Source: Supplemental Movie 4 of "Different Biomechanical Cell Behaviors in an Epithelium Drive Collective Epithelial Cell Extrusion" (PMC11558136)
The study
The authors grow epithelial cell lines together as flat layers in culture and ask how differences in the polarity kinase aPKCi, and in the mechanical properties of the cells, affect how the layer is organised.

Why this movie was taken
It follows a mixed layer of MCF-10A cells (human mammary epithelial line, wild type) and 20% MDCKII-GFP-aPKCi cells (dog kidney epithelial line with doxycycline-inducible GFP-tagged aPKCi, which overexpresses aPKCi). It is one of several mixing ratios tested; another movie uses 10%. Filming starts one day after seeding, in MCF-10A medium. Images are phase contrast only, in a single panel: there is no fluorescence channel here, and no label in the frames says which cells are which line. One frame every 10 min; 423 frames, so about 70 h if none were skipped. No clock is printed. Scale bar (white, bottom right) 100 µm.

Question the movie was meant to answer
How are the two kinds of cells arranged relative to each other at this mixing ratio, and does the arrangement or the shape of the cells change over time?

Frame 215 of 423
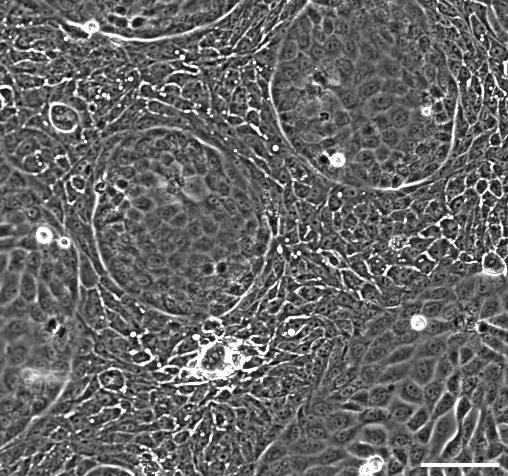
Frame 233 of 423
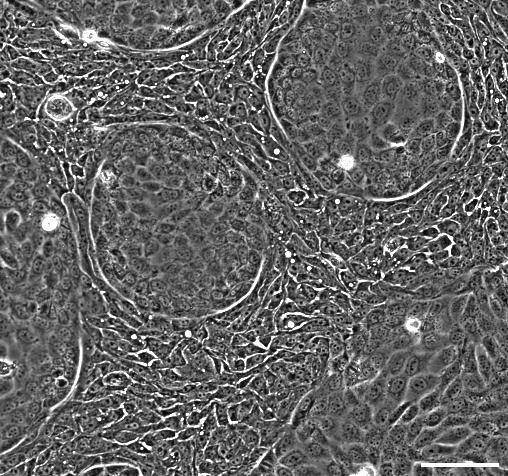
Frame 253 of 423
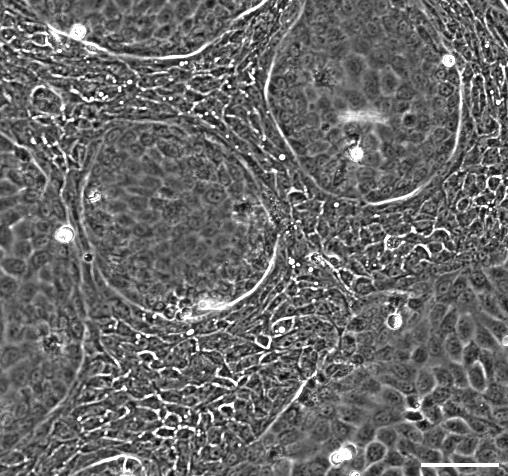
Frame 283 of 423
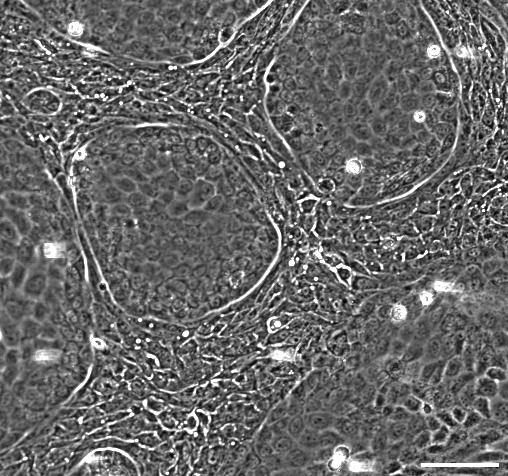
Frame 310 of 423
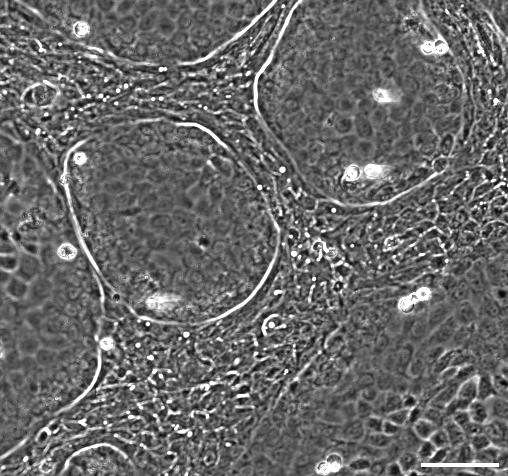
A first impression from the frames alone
The expanding population visibly sheds cells, while the squeezed population shows few shed bodies. Seen: the upper-right island gathers several persistent bright bodies, mostly by frames 385-423. Some follow local contraction and resealing, and many lie near its lower rim. The narrowing bands show far fewer comparable bodies. Established: crowding can drive live extrusion, and in mechanical competition the compressed loser is usually the one eliminated. Inference: the presumed MDCKII islands may gain area while also relieving their own crowding, so gain of ground and cell loss are not opposites here. The two lines may have different extrusion thresholds, or MCF-10A cells may tolerate compression by thinning and stacking.

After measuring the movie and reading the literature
Spreading islands shed cells; few seen between them
In one movie of two mixed epithelial lines, 20 single cells were seen popping out of the expanding dog-kidney islands and none clearly out of the squeezed human breast cells between them; why they differ is untested.

Limits first. This is one field of one movie, scored by eye without blinding, per area rather than per cell. Labels, death reporters and a no-doxycycline mix are missing, so the cause is untested. On rechecking I found one event counted twice; the total is 20.

The paper's Fig. S1G outlines this field and labels the smooth islands PKC+, so islands are the MDCK line and bands are MCF-10A.

Seen: in 20 events a single island cell darkens and contracts for one or two frames and a bright round body is left on top. Nine were in the upper-right island; 15 of the 20 fall in the reader's window. One body stayed about 39 h. Other bodies float in, so counting bodies overstates local loss.

Of 20 band candidates none was a clear single-cell extrusion and three were ambiguous. At the island rate about 15 were expected. Bodies pasted into bands were found in 283 of 285 trials, but that control used the brightness detector, not the onset finder, and cannot reveal basal or slow loss. Four island events lie within 9 um of the rim. In the worst case, giving those four and the three patches to MCF-10A, the contrast falls to 16 against 7 and is not secure. Clustering at the lower rim was not established (p=0.20).

Inferred: the two lines handle crowding differently. Pure MDCK-aPKCi at 40 h shows many bright bodies and pure MCF-10A few (Fig. S1B/C), and MCF-10A packs more densely (Fig. S1D). Against this, pure MCF-10A at 12 h has many bright bodies, perhaps mitoses. aPKCi may add to it: single aPKCi+ cells leave MDCK-WT layers while GFP-CAAX cells do not, though Movie 1 has bodies over GFP-negative areas too. Tension in clusters of the 10% mix argues against simple pressure relief.

Repeats are weak. Movie 8 agrees but its cluster is retracting. Movie 3 has too little exposure. Movie 6 shows bodies over both regions.

Fig. S1G shows the bodies without comment; I found no comparison by line in what I read, with Figs 3, 4, S2 and S3 not opened as images. The nearest paper, PMC8137148, already has winners dying at high density and extrusion under crowding, but the compressed losers die. What is left as new is the one-movie count with visible loss on the expanding side. I rate it a new case of a known kind.

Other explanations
1. Debris landing on islands: true for some bodies (streaks), contradicted for the 20 in-place onsets. As whole account about 3%.
2. Unequal visibility or retention: MCF-10A bodies float off, or loss is basal, slow or briefer than 20 min. No clear contraction flash seen in bands, but these losses would be missed and the onset finder was not calibrated there. About 20%.
3. aPKCi overexpression drives single-cell extrusion: the paper reports it for aPKCi+ in MDCK-WT, not for GFP-CAAX (text a check, Fig. 1A). Against a clean form of this, Movie 1 has bodies over GFP-negative areas too. Untested with MCF-10A. About 15%.
4. Confinement by MCF-10A raises shedding: pure MDCK-aPKCi also carries bodies; no significant rim enrichment. About 7%.
5. Mitotic rounding: scored bodies persist without splitting into two spread cells in the montages; rejected for the scored set, not for pure-layer panels.

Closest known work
PMC8137148 (opened in passages) is the nearest: MDCK-WT against scribble-depleted MDCK; homeostatic density decides mechanical competition, live extrusion follows crowding, and winners also die, at higher density. Same: winners can lose cells. Different: there the compressed losers die. What is left as new: a one-movie count in which the visible loss is on the expanding side (20 against 0 clear).
PMC11558136 (source, opened): same movie; takeover and compression, and single aPKCi+ extrusion in MDCK-WT mixes; no comparison of shedding between lines found.
Abstracts only: PMC4914932 (active-YAP MDCK cells extruded by normal neighbours); PMC4337653 and PMC11378474 (crowding leads to extrusion, or to jamming or extrusion). The aPKC search found nothing relevant.

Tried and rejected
Brightness-peak tracking gave many false hits in late bands as contrast rose. The texture mask was distorted by the bodies and labelled island events as band; replaced by hand outlines at f190, f310 and f423, interpolated. Rim enrichment not significant. Duplicate left-island event removed, 21 to 20. Claim of few island bodies before f165 withdrawn. A burst near f179-198 was noticed, not tested.

